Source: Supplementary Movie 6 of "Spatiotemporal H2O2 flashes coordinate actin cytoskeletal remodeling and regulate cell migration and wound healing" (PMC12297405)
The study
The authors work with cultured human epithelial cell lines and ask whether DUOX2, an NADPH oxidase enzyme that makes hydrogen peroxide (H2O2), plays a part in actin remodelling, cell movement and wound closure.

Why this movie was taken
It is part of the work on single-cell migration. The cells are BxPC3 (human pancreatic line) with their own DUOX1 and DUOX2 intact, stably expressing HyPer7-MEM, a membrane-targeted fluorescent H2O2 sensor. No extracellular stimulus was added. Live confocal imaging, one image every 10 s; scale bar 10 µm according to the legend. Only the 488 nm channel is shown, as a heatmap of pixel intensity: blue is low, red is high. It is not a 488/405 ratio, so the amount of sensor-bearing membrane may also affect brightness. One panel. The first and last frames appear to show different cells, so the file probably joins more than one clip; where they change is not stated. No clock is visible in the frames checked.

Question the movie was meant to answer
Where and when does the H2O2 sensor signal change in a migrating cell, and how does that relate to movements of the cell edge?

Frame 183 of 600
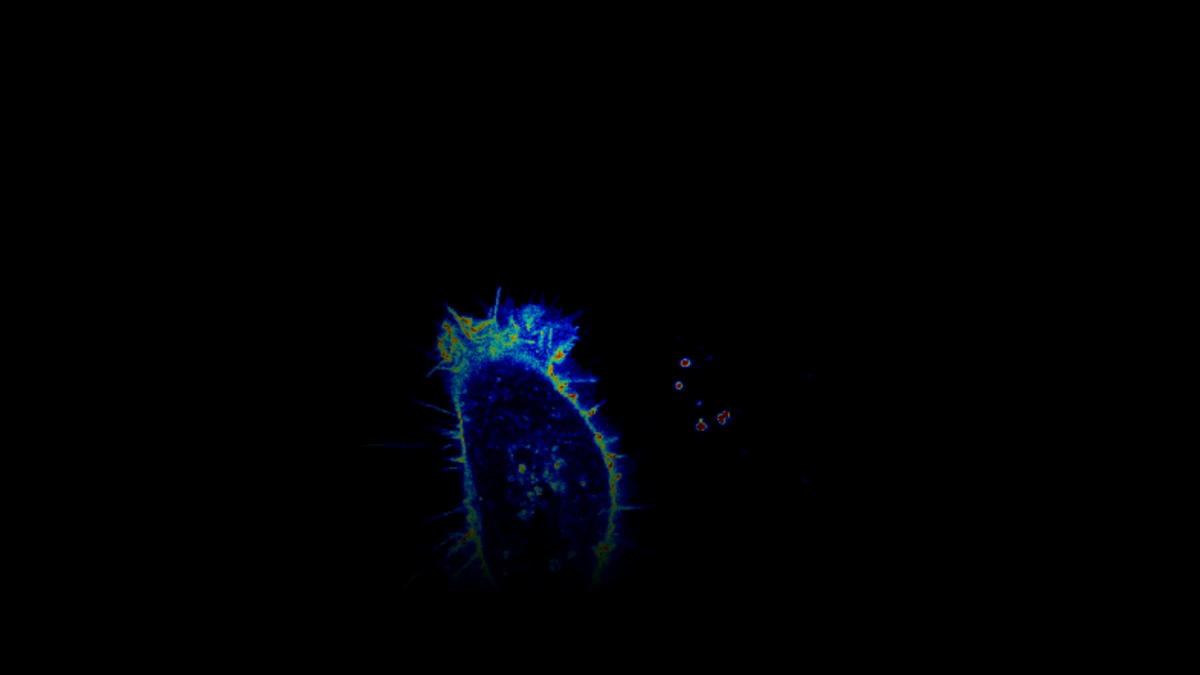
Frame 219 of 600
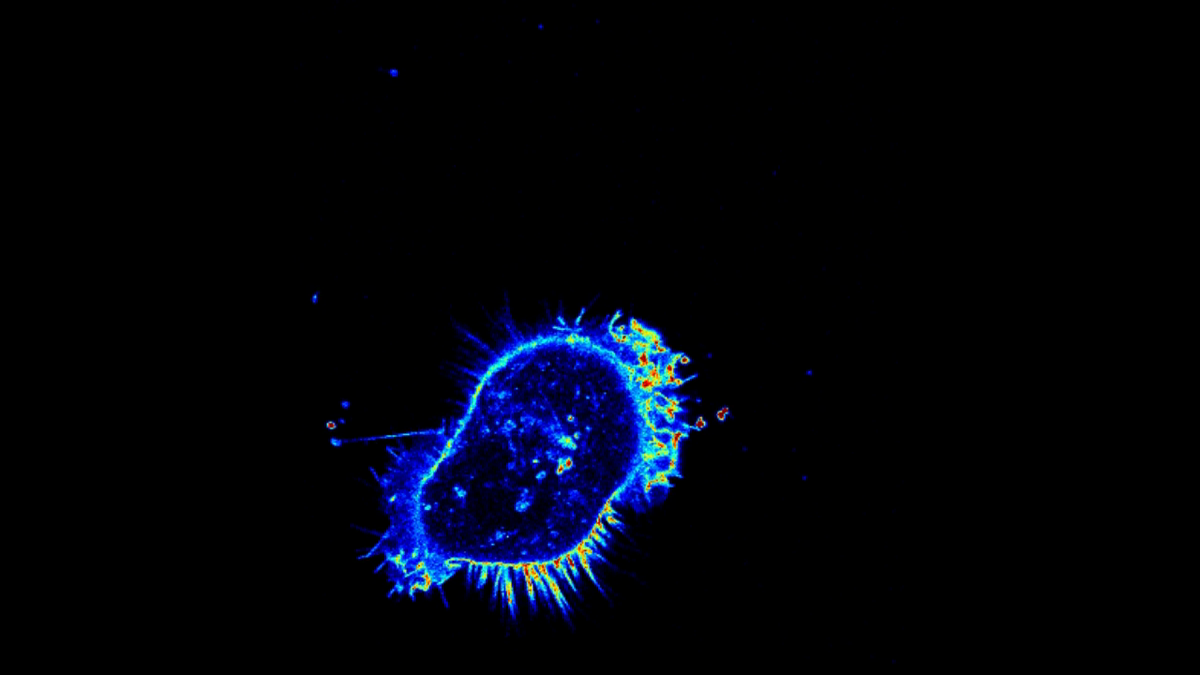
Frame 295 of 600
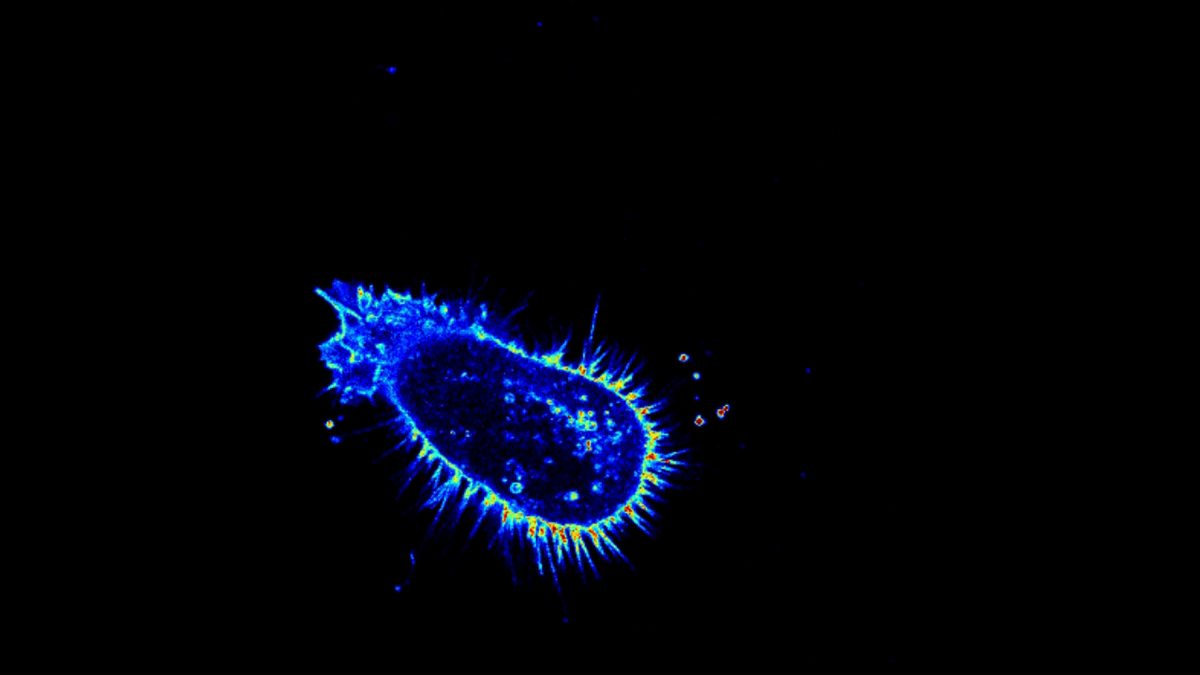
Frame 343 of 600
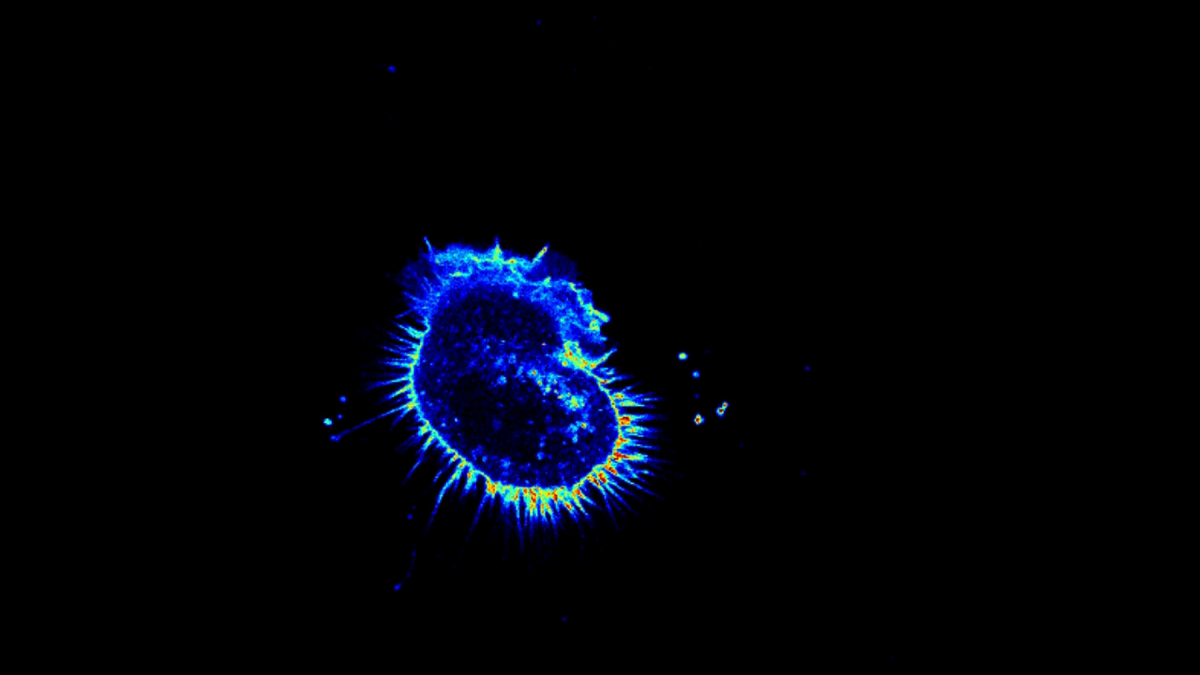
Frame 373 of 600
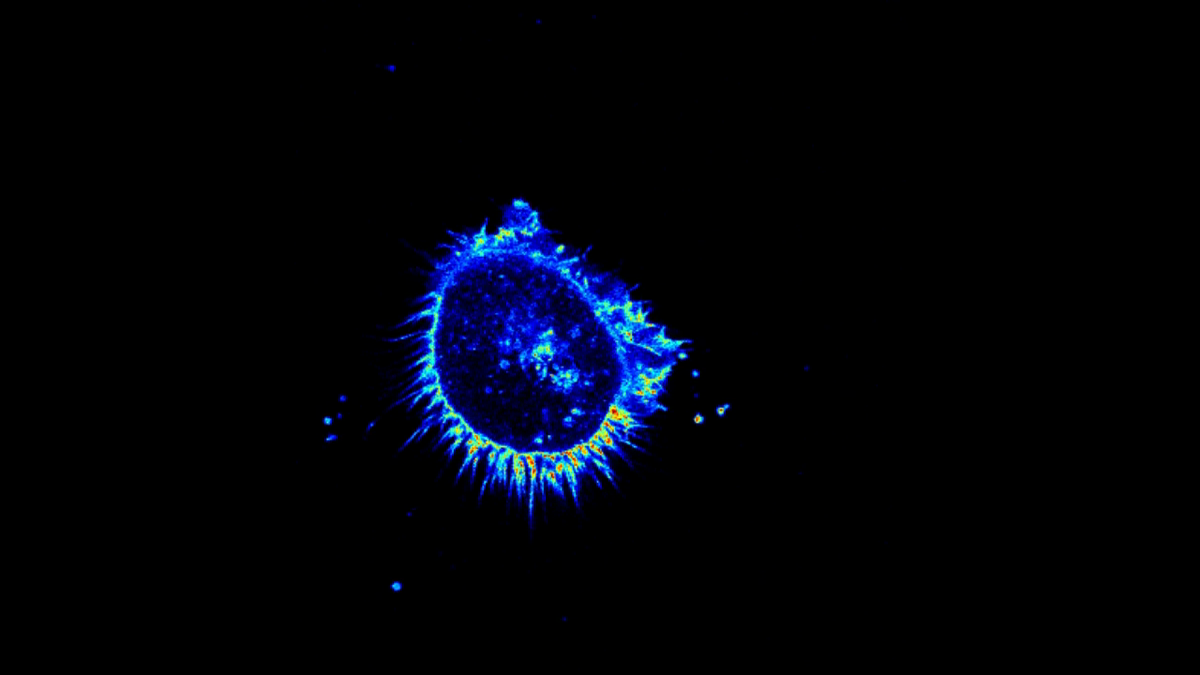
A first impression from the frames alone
The cell's long axis turns about half a revolution in one direction while the vesicle cluster stays almost in place. Seen: the elongated body stands end-to-end at 205, leans diagonally at 219-222, lies nearly across at 239-256, tilts the opposite way at 290-307, and is upright again at 358. That is roughly a half-turn, clockwise as displayed, in the same sense as the travelling ruffles. By eye, the central vesicle cluster moves little and does not sweep around with the outline. Inference: the cortex and protrusion pattern circulates around a fairly stationary interior, so this is a rotating polarity or shape wave, not a spinning cell. The notes describe separate turns and sideways ruffle travel but not this continuous one-way rotation. Left-right biased cytoskeletal rotation is known in other cultured cells, so chirality is possible, but one cell cannot establish it.

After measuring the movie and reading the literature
Cell outline turns while its inside stays put
In one of two crawling pancreatic cancer cells filmed, the long axis of the outline swung about 145 degrees clockwise in two episodes over roughly 20 minutes, while the vesicles inside did not turn with it.

A crawling cell can change direction by turning bodily or by rebuilding its edges around its contents. One of the two cells in this movie does the latter, once, in two episodes. What drives it is untested: actin, Rac and the nucleus are not labelled and nothing was perturbed.

The outline turn is real. An ellipse fitted inside the bright rim swings from -3 to -151 degrees between frames 196 and 351, clockwise as displayed; 28 of 31 sampled steps go that way and the three reversals are about a degree or less. "Half a revolution" is slightly generous, and it is not continuous: about 113 degrees come by frame 276, almost nothing from 281 to 321, and about 30 more by 351. Removing repeated frames gives about 20 minutes at 10 s per image.

The inside does not follow. Chained registration of vesicle texture sums to within 6 degrees of zero while the outline turns about 140. Over longer gaps in which the outline turned 20-45 degrees, the interior failed to follow in 10 of 10 overlapping intervals; in 3 it appeared to turn 15-21 degrees the opposite way, so "exactly still" is too strong. The same search recovers the outline's own turn and imposed rotations. The cluster does shift by tens of pixels. Debris drift is about 5 pixels, and retraction fibres stay anchored by eye.

In the first episode, two of two ruffling lobes creep clockwise: 30 to 96 and 236 to 321 degrees. A rotating wave is one reading, but the evidence for a single wave is poor: the left lobe slips back, the right lobe's track falls back as its signal fades, profile drift turns counter-clockwise in 271-346, and the second episode follows a fresh protrusion on the concave side. Then the cell rounds up and the axis swings back. Ordinary re-polarisation is at least as likely.

Handedness is not supported. In the first cell the ruffles on the two sides travel in opposite senses, twice, and a later lobe in the second cell moves back and forth. Three other movies contain no comparable cell.

The source paper does not describe the turn in the passages searched; Fig. 4h shows only the first cell. The nearest opened work reports rotating protrusion patterns in Dictyostelium; isolated Caco-2 cells show nearly the reverse, a turning interior within a round periphery. What is left as new is small: one epithelial cell in which a turning outline is measured apart from a non-following interior.

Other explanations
1. Whole-cell spinning. Against: interior fails to follow the outline in 10 of 10 intervals, chained sum about 0, retraction fibres anchored. About 3%; the nucleus is unlabelled, so its rotation is untested.

2. Ordinary re-polarisation: protrusions happen to extend on successive sides, with no wave. For: the plateau, the new protrusion at 322-358, the back-and-forth later lobe, and rounding after 361. Against: both first-episode lobes drift the same way for 50-75 frames. About 60% for the whole sequence; it is a version of the best explanation, not its opposite.

3. Intrinsic left-right bias. Against: in cell 1 the left lobe goes clockwise and the right counter-clockwise, twice (a check kymograph, by eye); cell 2 later drifts both ways. For: 3 of 4 tracked lobes in cell 2 go clockwise. About 5%; cannot be tested with two cells.

4. Artefact. The splice (about 183) lies outside the window; repeated frames affect timing only; debris drift is about 5 px. The confocal plane shows one level only, so a tilt of the cell is not excluded, but it would not give the measured axis swing without moving the vesicles. About 2%.

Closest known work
PMC2581918 (opened), nearest: Dictyostelium spontaneously shows elongation, ROTATION and oscillation patterns; rotation is lateral propagation of pseudopodia, with turning modes lasting about 10-20 min, and is rare when PI3K is blocked. Same: unstimulated, transient rotation of protrusions and shape. Differs: amoeba, period 2.5-3.5 min; the passages read do not compare the interior. Left as new: a human epithelial cell and the measured non-rotation of its vesicles, in one cell.

PMC12387757 (opened): isolated Caco-2 cells; nucleus and cytoplasm circulate clockwise in round, non-migrating cells. Nearly the reverse of this cell.

PMC6705860 (opened): biased peripheral ruffles seem to set new turns in crawling microglia. Same: ruffles lead turning. Differs: about 6 s ruffle period; no half-turn of an outline in the passages read.

PMC3305346 (not opened; abstract only): curvature waves travel along the Dictyostelium edge.

Searches for rotating lamellipodium waves in keratocytes returned no matching paper; one may exist outside this collection.

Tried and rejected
Lamella kymographs from a large-opening core mask failed and were replaced by body-subtracted ones. First debris centroids were contaminated by ruffles and replaced by spot tracking. Angular cross-correlation of lamella profiles went against steady clockwise travel in some windows: +0.9 to +1.4 deg/frame in 196-271, but -0.6, -0.15 and -0.9 in 271-346, then +0.6 to +0.75 in 346-421 and -0.8, -0.7 in 446-496. Filopodia contribute to these values, but the mixed signs agree with the plateau and later reversal. In cell 1 the same measure is mostly positive although its two lobes diverge, so it cannot be read as a whole-cell direction. Vesicle-cluster angle about the body centre wanders between 59 and 103 deg because the centre moves. The cell 1 body mask loses its top in many frames, so its axis drift (about 40 deg clockwise, partly reversed) is not relied on; a clean outline axis and interior test for cell 1 was not run.

